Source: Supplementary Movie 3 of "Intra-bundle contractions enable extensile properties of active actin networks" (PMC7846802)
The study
The authors rebuild a minimal cell cortex from purified proteins, with no cells, on a fluid supported lipid bilayer on glass. They test how non-muscle myosin II (NMMII, from human platelets) affects an actin network that is still polymerizing. The tether is human VASP (carrying a Dictyostelium G-actin-binding site), held on the bilayer by a His-tag; it elongates and bundles actin filaments.

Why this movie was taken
It is the overview of a network polymerizing with 200 nM NMMII, to be compared with a VASP network without NMMII. Single panel, time-resolved TIRF microscopy, so only actin close to the bilayer is seen. Magenta is rabbit muscle actin (500 nM in the general protocol, 10% of monomers labelled with Atto 488); myosin and VASP are not shown. The protocol also includes ATP with regeneration and 0.4% methylcellulose. VASP tethering here is inferred from the text. One frame every 10 s; the printed clock, in seconds, runs from 10 to 600. Scale bar 10 µm.

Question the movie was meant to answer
How does an actin network grow and change its architecture over time when NMMII is present, and where does new actin signal appear?

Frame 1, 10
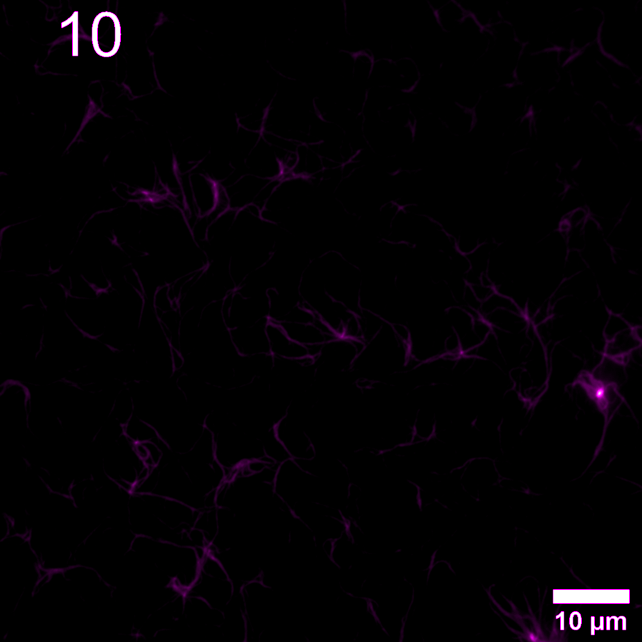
This is a cell cortex cut down to a few purified parts: actin monomers that assemble into filaments, VASP that probably holds them on a fluid lipid bilayer, and non-muscle myosin II burning ATP. VASP is known from other work to sit at barbed ends, speed the addition of monomers and bundle neighbouring filaments. Myosin II assembles into short bipolar filaments that walk toward barbed ends, so they can slide, gather, bend and break actin. Because the bilayer is fluid, the tethers can drift and offer little resistance to that pulling, while methylcellulose keeps filaments near the membrane. The experiment asks how these motors shape a network that is still growing, and where it adds actin.

The network already has a history at clock 10: a companion close-up of the same field runs on a clock 190 s ahead, so assembly probably began about three minutes earlier. Thin, curved filaments or small bundles converge on star-shaped nodes, some nodes are linked into short chains, and one compact cluster is by far the densest. It looks sparse partly because the display cuts off the dimmest actin. Tight bends and a small ring below the central star show that the thin bundles are flexible. Myosin may have gathered filaments into these nodes, but VASP clustering and bundling could also do so, and one still frame shows no contraction.

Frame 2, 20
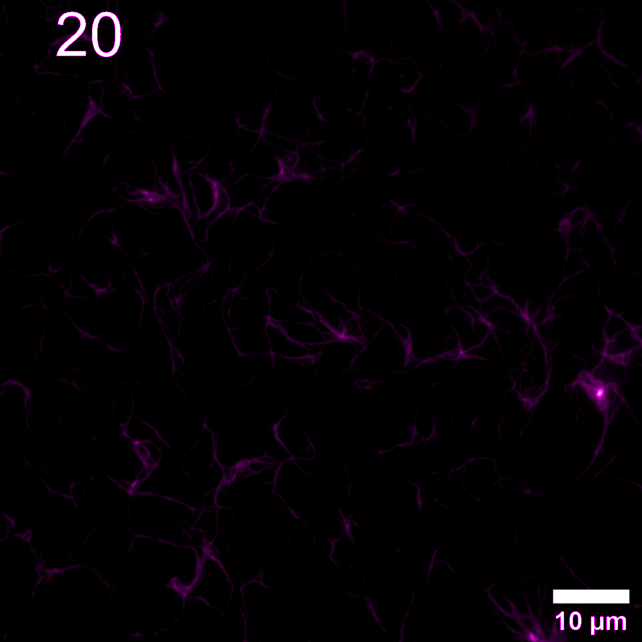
The network is gaining actin without being visibly pulled together. Over these 10 s the total actin signal rises by about a third while the main nodes, the bundles linking them and the small ring keep their places and spacing. Faint, thin filaments or small bundles surface around them: some fringe the existing nodes and the densest cluster, one curls in a gap beside a thick bundle, and one now spans from a node to a neighbouring curved bundle. So new signal appears both on the existing scaffold and between its arms.

Several of these stretches are a few micrometres long and emerge along their whole length at once, only just above the darkest displayed level. They are therefore better read as thin bundles that were already there and have gained enough actin to be seen than as filaments built from scratch. At 500 nM actin a bare barbed end should add only about 0.15 µm in this time, and VASP-driven ends reach about 25 subunits per second, or 0.7 µm per 10 s, at four times this actin concentration [PMC4543927]. Side-by-side capture by VASP, or filaments landing from solution, could supply the rest. The stable nodes suggest any myosin gathering happened before recording began, or that its forces are currently balanced.

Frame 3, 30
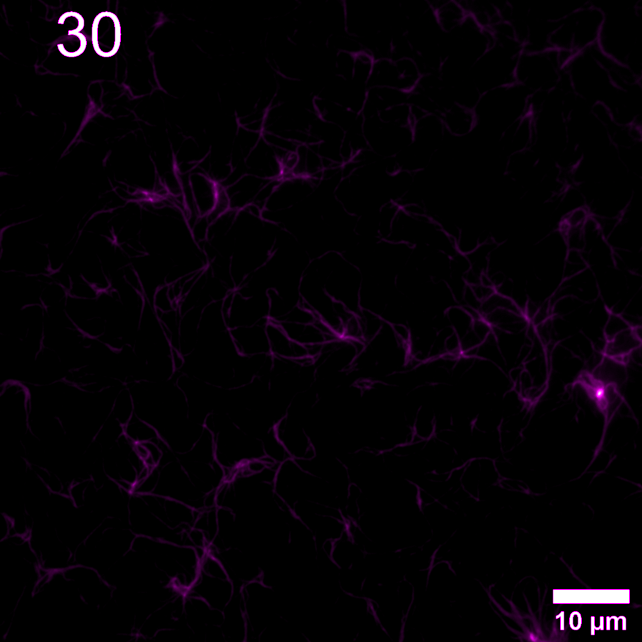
The network is still being built out around fixed nodes, and its arms are becoming better connected. One star-shaped node shows a thin arm about 3-4 µm long that reaches a previously separate strand below it. Elsewhere, faint broken stretches now read as a continuous strand running into a linking bundle, and fine filaments or thin bundles thicken near the looped bundles. Several existing nodes and bundles also gain actin, so growth both reinforces the scaffold and fills gaps.

These arms probably did not grow from a tip in 10 s. Strands that first became visible at clock 20 gain about the same amount again by 30, evenly along their length, and others come into view just as faintly. That steady rise fits thin tracks thickening as filaments add alongside them; a single filament landing whole should instead jump once and then stay level. VASP bundling would hold the added filaments in place. The spacing between nodes is unchanged, so there is still no visible net contraction. Myosin may be crosslinking or pulling locally, but actin alone cannot show that.

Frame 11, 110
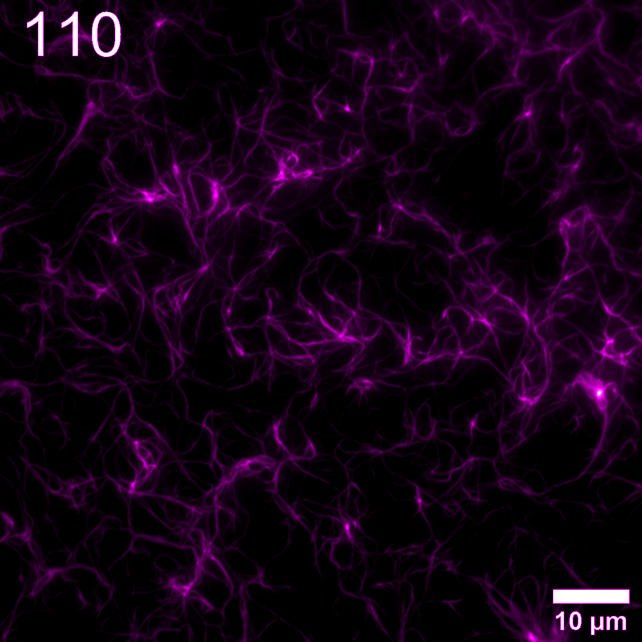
The network has moved from sparse stars to a connected mesh, and some of its foci are becoming clusters. Total actin signal rises about fourfold over 80 s, and the brightest quarter of the area at clock 30 takes more than half of the gain, while fine filaments or thin bundles fill many of the spaces between. The arc above the central star, faint but traceable from the start, becomes a distinct, nearly closed loop. Bare barbed ends would probably add about 1 µm in this time at 500 nM actin, and VASP-assisted ends more, so elongation can contribute as well as capture and bundling.

In the upper centre, a bead on a thin strand, dim at clock 30, becomes a compact focus as bright as the core of the central star. The small ring below that star fattens, partly loses its hollow and puts out radiating arms. Myosin may be gathering or folding filaments at such sites, and a companion two-colour movie shows bound myosin II where a cluster forms, but VASP bundling could look similar here. The main nodes keep their spacing and several large gaps stay open, so there is no network-wide contraction.

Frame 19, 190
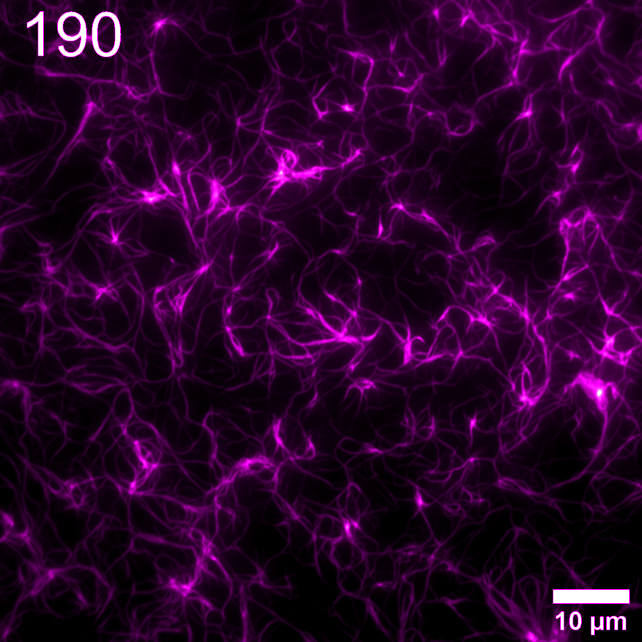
The network now grows mostly by thickening what it has already built, with the total actin signal doubling over these 80 s. The looped node above centre changes most: its stem thickens, its loop brightens but stays open, and the beaded arm on its right becomes a continuous, frayed bundle. The arms of the central star also thicken, its neighbour to the right becomes spikier, and the compact focus in the upper centre doubles in area to about 0.9 µm². The build-up is gradual, without a sudden collapse. Fine filaments or thin bundles still appear in some gaps, but the large voids stay largely open.

VASP is probably zipping new or drifting filaments onto existing bundles while elongating their barbed ends. Myosin could reinforce this: if it sorts filaments so that barbed ends, and the VASP on them, collect at nodes, growth would concentrate there. Actin alone shows neither polarity nor motors. Node spacing still holds, so any pulling is local or balanced. The brightest nodes gain without visible depletion around them, which favours continued assembly or capture over gathering of nearby filaments alone.

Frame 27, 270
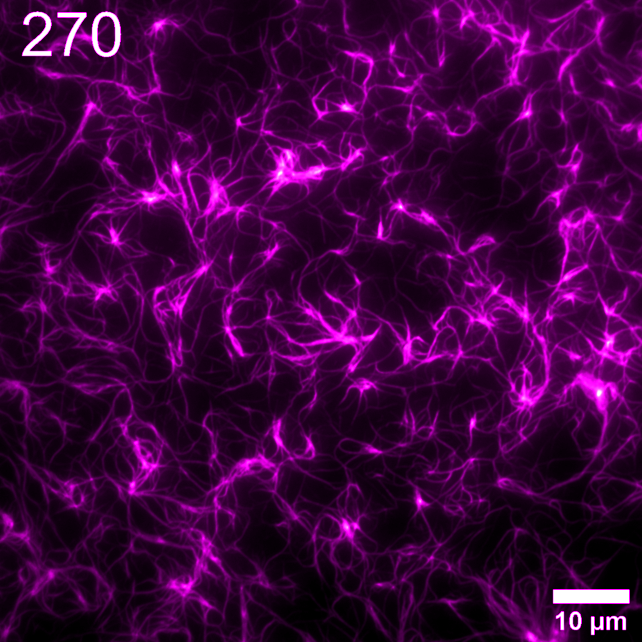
The network keeps the layout it had, while its nodes and foci swell into clusters. The looped node above the central star changes most: actin fills in its open loop, and its right arm thickens far out along its length. The compact focus in the upper centre grows from about 0.9 to 1.5 µm² and bristles with short arms. A spindle-shaped bundle beside the chain between the two large voids doubles in area, and the small ring below the central star nearly loses its hollow. The strand under that star's right-hand tip, already distinct, thickens in step with the rest of the mesh.

Centres that stay put and widen in all directions fit VASP capturing and elongating many filaments at one place. Myosin could prepare such places by folding or sliding bundles so that more filament ends and sides meet there. Filling of the loop and ring could be small contractions or simple infilling; actin alone does not separate these. No node moves toward another, and almost no part of the field loses actin, so material is mostly added rather than drawn in from the surroundings.

Faint filaments or thin bundles also become clearer in the large voids, which remain sparse. Established bundles are therefore favoured, but not the only, sites of actin gain.

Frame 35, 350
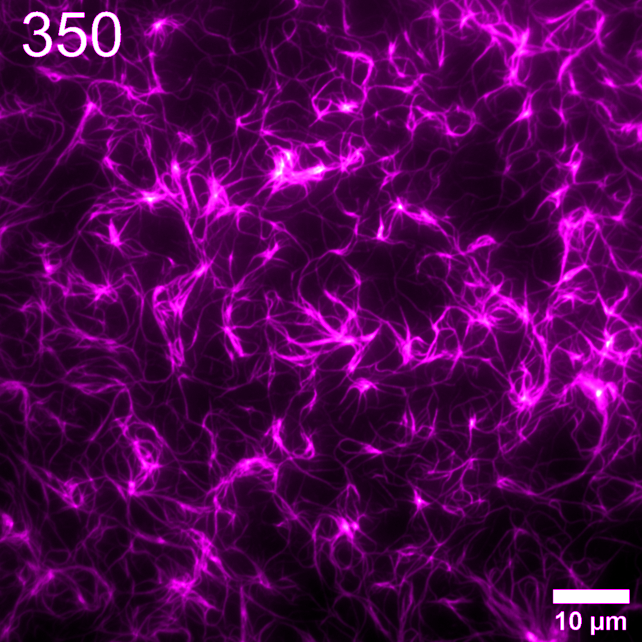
The network is still gaining actin at about three quarters of its earlier rate, and its clusters keep swelling on a fixed scaffold. Total signal rises by about a quarter: the cage-like mesh at the right gains strands, the looped node's hole all but disappears, and the upper-centre focus reaches about 2 µm². A small star at the left packs its upper arms into a solid wedge that grows outward from the base, from about 2.3 to 2.9 µm long. At the edge of the upper-right void, a faint strand hanging from a node becomes a clearer, branched bundle, while the voids hold only sparse, fine filaments. Capture and VASP bundling probably still favour places where actin is dense. A falling monomer pool could explain the slowing, though actin signal alone cannot establish that.

Bundling is not strictly one-way. The far right end of the looped node's arm, compact at clock 270, loosens into a frayed, looped tip. Myosin sliding or bending filaments could both pack the wedge and splay the tip, but thermal motion and VASP unbinding and rebinding could too. The main nodes keep their spacing, so any such forces remain local.

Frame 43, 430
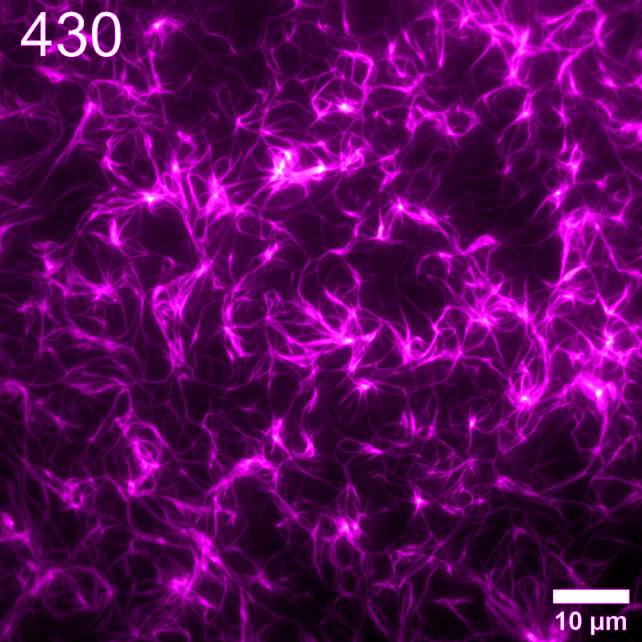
The network is slowing, to about half its peak rate of actin gain, while a few structures become more compact. Below the central star, the former ring has become a single dense focus with arms radiating from it like a small aster. The star's own core also tightens: its peak rises about 15% while the dense area around it shrinks. On the chain of bundles separating the two large central voids, a small open loop near the right end gradually fills into a compact, leaf-shaped bundle while its base stays put. VASP zipping strands together, with more filaments captured between them, would explain all three. Myosin sliding or bending strands inward fits the aster-like focus especially well, but actin alone cannot separate these.

Established bundles and the cage-like mesh at the right gain modestly. The voids keep their outlines and hold only fine strands, although their diffuse signal rises too, perhaps from filaments lying just above the bilayer. Growth now favours the dense parts less strongly than before, and a few small spots begin to lose actin. Node spacing holds, so tension, if present, is still not contracting the mesh as a whole. The slowing fits a shrinking monomer pool, increasing crosslinking, or both.

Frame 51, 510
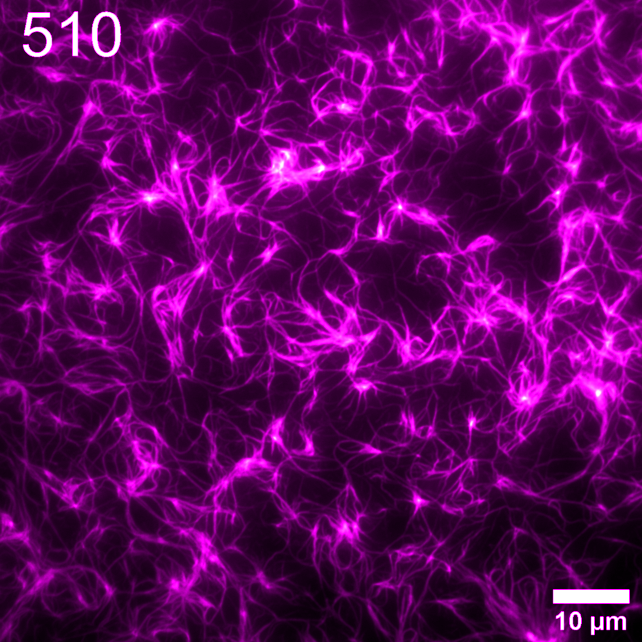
The network has nearly stopped gaining visible actin, about 6% in these 80 s, and some of its densest parts begin to loosen. The core of the central star dims and spreads over nearly twice the area. A small cluster near the left edge also spreads, and its centre shifts by about half a micrometre. Most bright nodes hold steady while the thinner parts of the mesh still gain a little. Uniform photobleaching would not pick out a few cores, so filaments there are probably splaying, or lifting away from the bilayer. Myosin sliding bundles apart or VASP exchange could do this. Assembly overall may be approaching balance as monomers run low, although bleaching could hide slow growth.

Below the central star, a compact actin focus gains a short strand leading down toward the neighbouring arched bundle. This link becomes distinct only late in the interval, while the focus itself barely moves. A flexible strand that swung across and was captured by VASP would explain it better than the two structures being hauled together; myosin could have bent or slid the strand, but so could thermal motion. With the larger scaffold unmoved, any motor forces still act over short distances, or are resisted by the crosslinked mesh.

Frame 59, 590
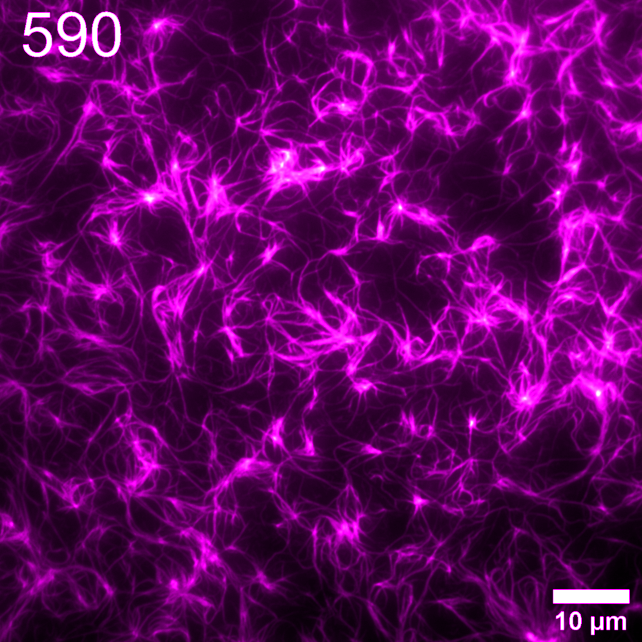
The network has reached a plateau in total actin, but actin is being redistributed inside it. About a quarter of the bright nodes dim by more than 5%, while the sparse areas gain slightly. Below the central star, the crown of the arched bundle opens, and the packed leaf-shaped bundle on the chain between the voids shows a gap again. Bundling is thus reversible even where actin is dense. Other strands tighten: left of the star, fine strands become clearer between the upper end of the C-shaped bundle and a small neighbouring loop, and the hooked bundle beside the compact focus draws into a narrower, upright wedge without its base moving far. VASP unbinding and recapture, myosin sliding or bending filaments, or thermal motion could do both. Photobleaching may add to the dimming.

The main nodes and voids keep their spacing, so the mesh shows no network-wide contraction even late in assembly. Myosin's pull may be balanced by crosslinks, lost through slipping tethers on the fluid bilayer, or too weak at this dose; actin alone cannot decide. Across the movie, early nodes and bundles were the favoured sites of actin gain and swelled where they stood, with finer growth between them.

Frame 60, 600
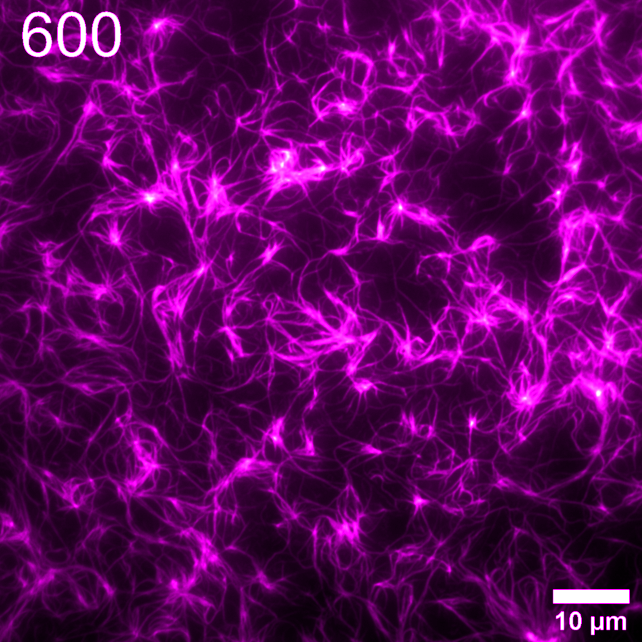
The network ends the recording essentially unchanged: over these last 10 s no node moves, no bundle clearly thickens and no new link forms. Total actin signal stays within about 1%, whereas the same interval at clock 10 to 20 raised it by about a third and brought several thin strands into view. Visible recruitment has therefore all but stopped. Monomer depletion is the likely reason, though bleaching could mask slow gain, and subunits may still exchange without changing the total.

Even the fine strands crossing the upper-right void keep their paths, including the thin one below the hanging bundle. They are therefore probably held near the bilayer by VASP, crosslinks or methylcellulose crowding rather than drifting through the TIRF layer. Myosin could still be cycling and holding tension within this crosslinked mesh, but static actin cannot distinguish balanced pulling from little pulling at all. The final architecture is swollen, star-shaped clusters joined by thick bundles around sparse voids.

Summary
This minimal cortex builds an actin mesh on a fluid bilayer. VASP, probably the membrane tether, should elongate barbed ends and bundle filaments, while NMMII can slide, bend or crosslink them using ATP. At clock 10, probably about three minutes into assembly, curved filaments or thin bundles already converge on star-shaped nodes. From 10 to 30, strands several micrometres long come into view and brighten steadily along their length, so they are probably thin tracks gaining filaments. By 110 the stars have joined into a mesh. From 110 to 350, nodes and foci swell into clusters: the looped node fills in, and a dim bead in the upper centre becomes a cluster of about 2 µm². By 430 a small ring below the central star has become an aster-like focus. From 350 to 510 gain slows. From 430 some dense cores loosen, and by 510–600 total actin is flat, probably because monomers run low, though bleaching could contribute. Node spacing holds throughout: change is local, without visible network-wide contraction.

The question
The movie answers this partly. With NMMII present, sparse stars (clock 10) become a connected mesh (110), then swollen clusters and thick bundles around sparse voids (270–510). Actin is added preferentially where it was already dense: from 30 to 110 the brightest quarter of the area takes 56% of the gain, falling to about 40% by 350, and the preference is gone by 510. Clusters widen in place without clear loss around them until after 350, which agrees with the authors' description of swelling growth. In their companion movie without NMMII, growth is spread more evenly over curved bundles (about 33% in the brightest quarter) and still continues at 600. That supports a role for NMMII, but it is one smaller field at another magnification and possibly another stage. This movie alone cannot separate polymerization on site from landing, bundling or gathering, and myosin and VASP are unseen.

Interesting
First, the early layout persists: the central star and looped node keep their places from 10 to 600 despite a fluid membrane. Early nodes may capture later actin, with crosslinking limiting their drift. I am confident of the persistence, not the cause. Two-colour actin added in sequence, plus single-molecule VASP tracking, would test it.

Second, clusters grow from small, specific sites: the ring below the central star loses its hollow mainly between 190 and 310 and becomes a compact focus by 390–430. A companion two-colour movie shows NMMII sitting at a junction before actin swells there, so local folding by myosin followed by actin capture is plausible. Confidence is moderate for the sequence, low for the cause here. Labelled NMMII in this field, with and without blebbistatin under non-phototoxic conditions, would test it.

Third, bundling is reversible: the looped node's arm frays between 270 and 350, the central star's core spreads between 430 and 510, and an arched bundle opens by 590. Bright foci in the myosin-free companion do not dim over its matching last interval, which hints at myosin, but bleaching may differ between recordings. Confidence is low. Photobleaching recovery on cores, with and without myosin, would show whether filaments leave or exchange.

